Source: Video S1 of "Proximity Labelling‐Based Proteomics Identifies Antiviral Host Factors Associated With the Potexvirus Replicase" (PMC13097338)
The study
The authors work with Plantago asiatica mosaic virus (PlAMV), a positive-strand RNA potexvirus. They use TurboID proximity labelling in Nicotiana benthamiana leaves to look for host proteins near the methyltransferase (MET) domain of the viral replicase, then follow up selected candidates. From earlier work, MET fused to GFP alone forms small granules close to the endoplasmic reticulum.

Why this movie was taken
One candidate is NbCBP, a calcyclin-binding protein. NbCBP-GFP and MET-mCherry are co-expressed transiently by agroinfiltration, without whole-virus infection, and leaf epidermal cells are filmed by confocal microscopy. Green should be NbCBP-GFP and red MET-mCherry (colours inferred from the tags); yellow or orange means both signals at the same pixels. Single merged panel, no organelle marker mentioned. 10 frames, 20 s apart per channel; the caption gives 3.3 min in total. The related still images were taken 1 day after infiltration; the age for the movie is not stated. Scale bar 10 µm.

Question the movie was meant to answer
Where are the two proteins relative to each other in the cell, and how do their signals behave over time?

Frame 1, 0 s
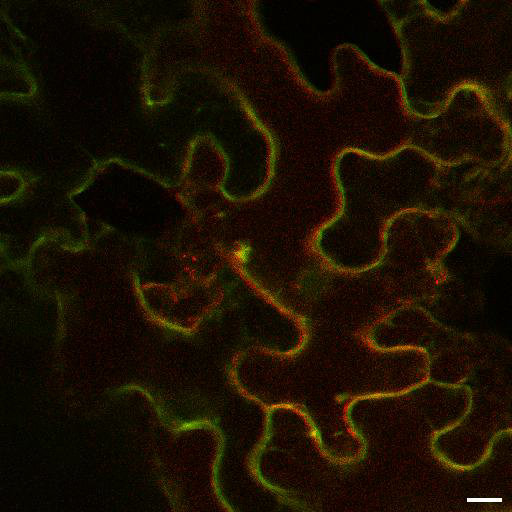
The system is the leaf epidermis of *N. benthamiana*, whose lobed pavement cells are each mostly filled by a central vacuole. Cytoplasm, ER and actin are squeezed into a thin layer against the wall and a few strands, and myosin-driven streaming normally keeps organelles moving through them. The cells make NbCBP-GFP and the viral MET-mCherry from introduced genes. With no virus replicating, the movie probes where MET and this host protein lie relative to each other, and whether they move together.

At the start, both proteins occupy the peripheral cytoplasm, overlapping along many cell margins and in a brighter shared patch at the end of one margin. Their balance varies: NbCBP dominates some cells and MET others, as expected when agroinfiltration delivers uneven gene doses. Where the signals run side by side, NbCBP sits about 0.5–1 µm to the same side of MET at almost every wall, whichever cell lies on that side. That points to a fixed offset between the channels, so these paired lines do not show separate compartments.

MET also forms two clusters of roughly micrometre-sized granules with little NbCBP signal even when the offset is allowed for. They are probably the ER-associated bodies known from MET-GFP, although no ER marker confirms this. Overlap within so thin a layer shows a shared compartment, not binding. The faint mCherry haze across cell interiors could be vacuolar or out-of-focus signal.

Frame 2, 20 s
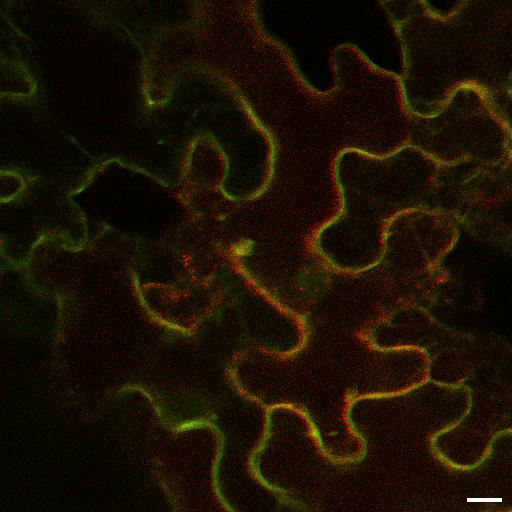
Streaming cytoplasm is rearranging its contents while the cells themselves stay put: the lobed margins keep their shape and both proteins stay along them, so the changes are internal traffic rather than tissue drift. MET's granules have regrouped within the same two regions. One scattered cluster is now drawn into a short chain, while the other is a more diffuse MET-rich patch with fewer distinct dots. Actin-myosin transport of the ER and attached bodies would explain this, but granules could also have left the focal plane, and 20 s is too long to track them individually.

The granules still carry little NbCBP. The two proteins do change together in cytoplasmic pockets: the shared patch at the margin's end is rounder, and a small body carrying both signals now sits against a nearby margin, about 2–3 µm from its earlier position if it is the same one. Bulk cytoplasmic flow could carry both without binding. A faint NbCBP-rich disc, roughly 8 µm wide, may be a nucleus, though no marker confirms it.

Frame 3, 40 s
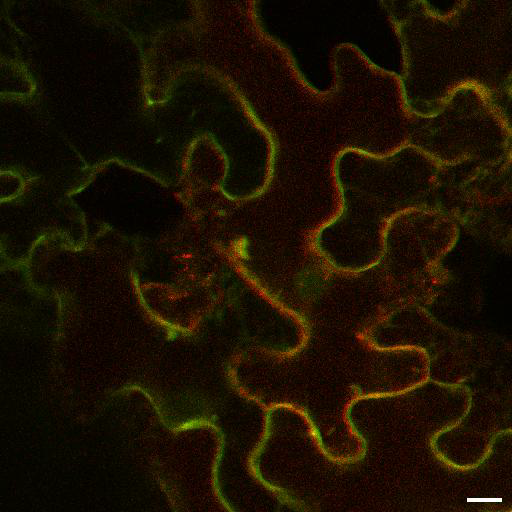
The cortical cytoplasm keeps flowing while the lobed margins hold still, and it now gathers in a new place: an NbCBP-rich pocket with some MET has appeared against the curved margin below the left granule cluster, where there was only a thin layer 20 s ago. The shared patch at the margin's end has narrowed. NbCBP looks stronger on one side of it, but the shift has the same size and direction as the constant offset between the channels elsewhere in the tissue, and the two patterns match closely once it is allowed for. The proteins have therefore not visibly separated.

MET's left-hand granules have regrouped again, from a chain into a short row with scattered dots below, while the right-hand region shows one bright dot among fainter ones. Both remain poor in NbCBP. Granules that rearrange without leaving their region suggest local ER-actin movement rather than long-range transport, although focus changes could contribute.

The NbCBP-rich disc has barely moved and contains little MET, which fits a nucleus better than a passing cytoplasmic pocket.

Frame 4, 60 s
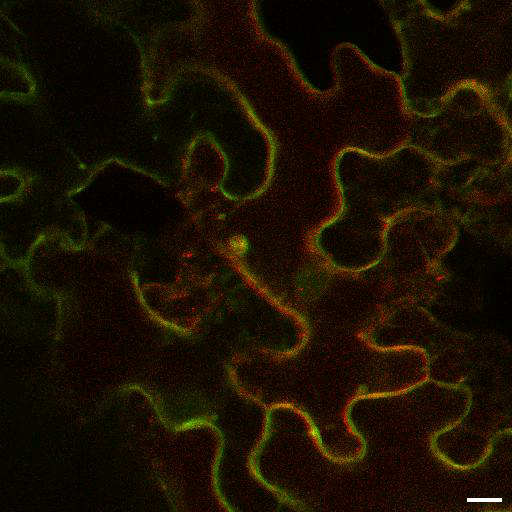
Cytoplasmic pockets form and disperse within tens of seconds, as expected of streaming. The NbCBP-rich pocket that appeared under the left granule cluster by 40 s has already dispersed or left the focal plane, leaving a thin layer again. The shared patch at the margin's end has instead rounded into a body about 5–6 µm across, with both proteins mottled through it in closely matching patterns. It could be cytoplasm pooled around an unlabelled organelle or a strand cut across. It could also be a large MET assembly that contains NbCBP: MET-GFP alone forms complexes wider than 2.5 µm near the nucleus and at the periphery, mostly static but sometimes moving along the ER (PMC8475525).

MET's granules keep regrouping locally: the left row is reduced to one bright granule with scattered fainter ones, while the bright right-hand granule, if it is the same one, lies about 2 µm away and looks elongated. Both remain poor in NbCBP, so the proteins share this body and mobile cytoplasm far more than they share granules. The presumed nucleus stays in place.

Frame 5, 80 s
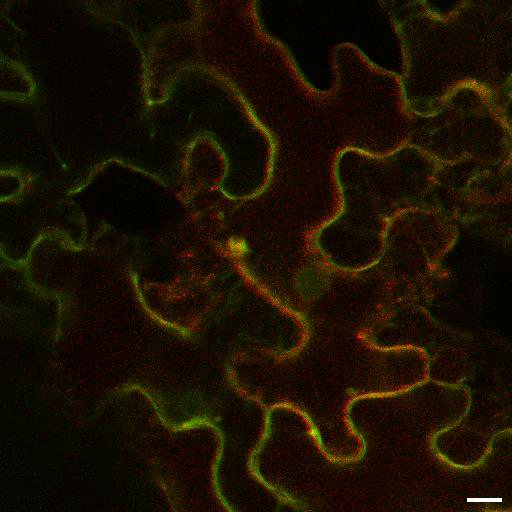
Streaming continues to remodel the thin cytoplasm between fixed cell margins. The shared body at the margin's end keeps its size and stays within about 1 µm of its place but loses its round outline, becoming lumpier, with both proteins concentrated in it. Pooled cytoplasm or a deformable MET assembly that contains NbCBP would both fit. Elsewhere, a small NbCBP-rich bulge on a lower margin has reversed: after moving about 6 µm away from the bend over the first minute, it lies about 3 µm back toward it and looks flatter. In the upper-left cell, a fine NbCBP-labelled strand and its terminal dot have shifted about 5 µm, probably a cytoplasmic strand sweeping through the vacuole.

MET's right-hand granule is dimmer but still distinct and elongated, about 2 µm from its last position if it is the same one, so it shuttles locally while perhaps leaving focus. MET also brightens at a margin tip roughly 30 µm away, too far to treat as the same material without a track between them. The left region keeps one bright granule, now fainter, among scattered NbCBP-poor ones. The presumed nucleus stays put.

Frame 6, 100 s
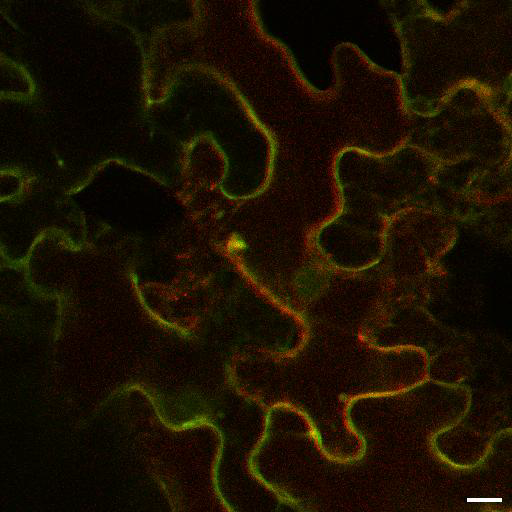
Streaming keeps remodelling the cytoplasm, yet some sites hold their contents. The shared body at the margin's end has become a compact wedge about 5 µm across and has edged another 1 µm, leaving it about 3 µm from where it began. NbCBP seems strong on one flank only because of the constant channel offset; the two proteins otherwise fill the wedge alike. A body that keeps its bulk while changing outline and creeping along fits either pooled cytoplasm or a loosely held assembly.

The NbCBP-rich bulge has moved another 3 µm back along the lower margin and rounded up at the bend, close to where it started. An outward and return trip within 100 s suggests back-and-forth movement of one cytoplasmic pocket, though 20 s sampling cannot exclude faster or interrupted movement. The NbCBP dot in the upper-left cell has shifted about 1–2 µm, and its strand is barely distinct.

MET remains bright at the margin tip, probably marking local retention. The left region again shows separate granules; the right-hand granule is fainter still among more thread-like signal, perhaps as ER or cytoplasmic strands enter focus. Both remain relatively NbCBP-poor, and the presumed nucleus is still stationary.

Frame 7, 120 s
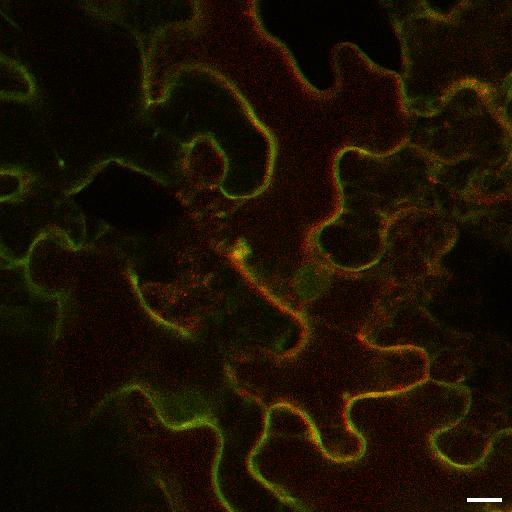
Streaming keeps reshaping the cortical cytoplasm, but some pockets have slowed or stalled. The NbCBP-rich bulge on the lower margin has moved only about 1 µm and sits at the bend, pausing after its outward and return trip. The NbCBP dot in the upper-left cell has also barely moved. The shared body has gone from a wedge to an irregular clump and has moved about 2–3 µm back toward its margin, undoing much of its earlier drift, with both proteins still concentrated in it. It is therefore loosely held there and being remodelled, whether it is pooled cytoplasm or a MET assembly containing NbCBP.

Inside the hook of that margin, NbCBP now forms a short band with little MET, probably a strand or fold of cytoplasm entering focus. The presumed nucleus shows a sharper outline, with MET stronger around it than within; a slight focus shift could explain this. The margin of the right-hand lobe is fading too, as a changing optical section would produce.

MET's left granules are dimmer and scattered, and the right-hand granule that had been dimming is no longer distinct. Gradual loss alongside these other changes suggests it left the focal plane, though dispersal is possible. MET persists at the margin tip, consistent with local retention.

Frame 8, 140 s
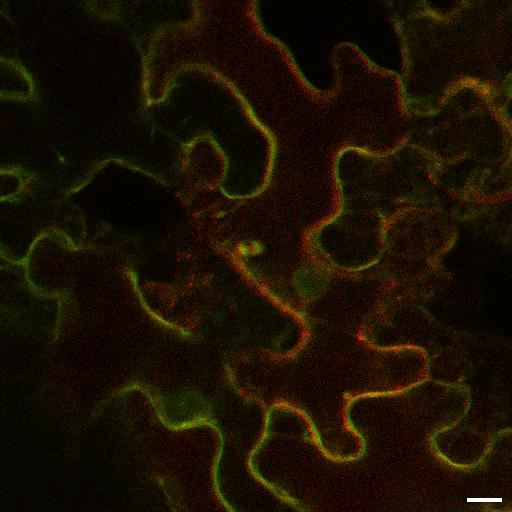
Streaming cytoplasm opens up the shared body at the margin's end. The solid clump of 120 s is now a looped body about 6–7 µm wide, its centre shifted roughly 3 µm into the cell. Both proteins are strongest in two flanks around a dimmer core; MET seems to fill the core only because of the channel offset. This could be a shell wrapped around an unlabelled organelle such as a plastid, a folded strand, or two assemblies side by side. The MET-rich margin beside it stays put, so the body is mobile and only loosely held there.

In the granule-rich cell at the far right, an NbCBP-rich streak with some MET that has been present throughout now looks like a loop, probably a strand or ER fold slowly changing shape. The NbCBP band inside the hook fades, whereas the bulge on the lower margin stays stalled at its bend. MET persists at its margin tip, which a faint strand carrying both proteins now links to the opposite margin. Its granules remain scattered and NbCBP-poor.

The presumed nucleus has not moved. A second NbCBP-rich oval, in the lower-left cell, is now clearer and is probably another nucleus coming into focus.

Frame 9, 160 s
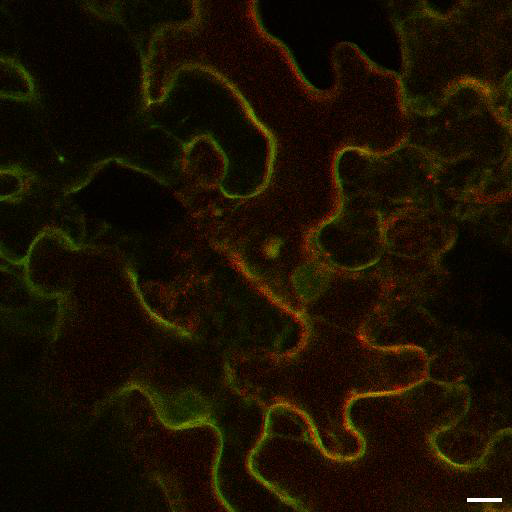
Streaming has carried the shared body away from the cell margin. It now lies about 7 µm further into the cell with no visible link to its old site, so it was not anchored there. That is at least 0.3 µm/s, below the 0.6–1.5 µm/s mean speeds of streaming organelles in this species (PMC4591342), although a pause or curved path would hide faster movement. NbCBP and MET still overlap within it, but its loop and dimmer core have given way to a smaller, fainter clump. It is probably held in a strand crossing the vacuole, either as cytoplasm around an organelle or as a MET assembly containing NbCBP. Rotation or a focus shift could hide the core, so the loop does not establish a lasting internal structure. Travelling together suits a shared carrier and does not require binding.

The NbCBP-rich structure at the far right remains but is less loop-like. Near it, MET brightens in one granule with little NbCBP; this granule has held its place for at least two minutes, about 30 µm from the right-hand cluster that faded. MET also persists at its margin tip.

The NbCBP bulge at the lower bend has flattened, while the band inside the hook remains, so its fading was not disappearance. Both presumed nuclei stay put.

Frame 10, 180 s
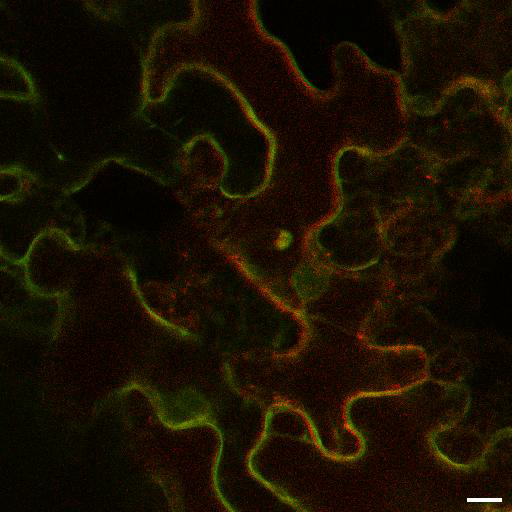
Streaming carries the shared body about 4 µm further into the cell, slower than over the previous interval and still with no visible link to the margin it left. It has become brighter, rounder and notched, about 5 µm across, with NbCBP and MET still closely overlapping. Its fading at 160 s was therefore probably a focus or orientation change rather than loss of contents. Cytoplasm around an unlabelled organelle, held in a strand out of the focal plane, would explain it; so would a large MET assembly that contains NbCBP and moves along the ER.

MET's bright granule near the far-right structure has barely moved but looks elongated, so it behaves as a stationary body, unlike the right-hand cluster that faded earlier. The left granules are still scattered; all stay NbCBP-poor. MET also persists at its margin tip and in mottled cytoplasm beside the presumed nucleus, whose interior remains NbCBP-rich. Both presumed nuclei stay put.

Across the movie, the proteins share peripheral cytoplasm and one moving body, while MET granules and presumed nuclei separate them. Such co-movement is compatible with interaction but cannot demonstrate it.

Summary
The pavement cells press their cytoplasm into a thin layer around large vacuoles. Streaming, known in plants to be driven by myosin on actin, probably reshapes this layer while the lobed margins hold still. NbCBP and MET share much of this cytoplasm throughout, although their balance differs between cells.

MET also forms NbCBP-poor granules in two main regions. They regroup locally, stepping 1–2 µm between frames, then dim; the bright right-hand granule is lost from view by 120 s. A separate granule, about 30 µm from it, holds its place from 20 s and is brightest at 160–180 s.

A body carrying both proteins changes shape and drifts a few micrometres at the end of one margin until 120 s. It opens into a loop at 140 s, leaves by 160 s and lies roughly 13 µm inside the cell at 180 s. It may be cytoplasm in a strand, perhaps wrapped around an organelle, or a large MET assembly containing NbCBP. An NbCBP-rich bulge on another margin moves about 6 µm out and back by 100 s.

Two NbCBP-rich ovals, probably nuclei, stay put and become clearer later. Some margins and granules fade gradually while other strands appear, so slow focal drift probably contributes.

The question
The movie answers the question partly. NbCBP and MET overlap in peripheral cytoplasm in all frames and travel together in one mobile body, best seen at 140, 160 and 180 s. They differ at MET granules, clearest at 0 and 40 s, where NbCBP is low, and in the presumed nuclei, clearest at 140 and 180 s, where MET is low.

NbCBP is displaced about 0.5–1 µm from MET in the same direction at most walls and in the body, in every frame. This constant offset between channels explains most side-by-side lines and one-sided flanks; allowing for it, the body's two signals match closely. Shared signal in a thin layer, or in one moving body, does not show binding. The 20 s interval and single focal plane prevent reliable granule tracking. Without an organelle marker, the movie cannot place either protein on the ER or identify the moving body.

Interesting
1. NbCBP is enriched over MET in two stationary ovals. If these are nuclei, NbCBP may enter or be retained there while MET is mostly excluded. Free GFP also fills nucleus and cytoplasm in these cells (PMC8475525), so no specific import is implied. I am fairly confident of the difference, but not that NbCBP accumulates over time, because focus may change. A nuclear marker, z-stacks, free GFP and NbCBP-GFP without MET would test this.

2. The mobile body carries both proteins at higher levels than the margin beside it during the first two minutes, shows a dimmer core at 140 s, then detaches. MET-GFP alone forms complexes wider than 2.5 µm, mostly static but sometimes moving along the ER (PMC8475525). This body may be one that contains NbCBP, or cytoplasm around plastids or a folded strand; confidence in any one is low. Chlorophyll autofluorescence, ER and actin markers, fast z-stacks and actin disruption would help distinguish these. Free fluorescent proteins would test for passive carriage.

3. MET is concentrated at one margin tip, already visible at 40 s and still there at 180 s. A fine strand carrying both proteins emerges from about 100 s and reaches it from the opposite margin, clearest at 140–180 s. The tip might be a strand or ER anchoring site that retains MET; confidence is low with one example, and the strand may simply be entering focus. ER and plasmodesmal markers, with photobleaching recovery of MET, would test this.

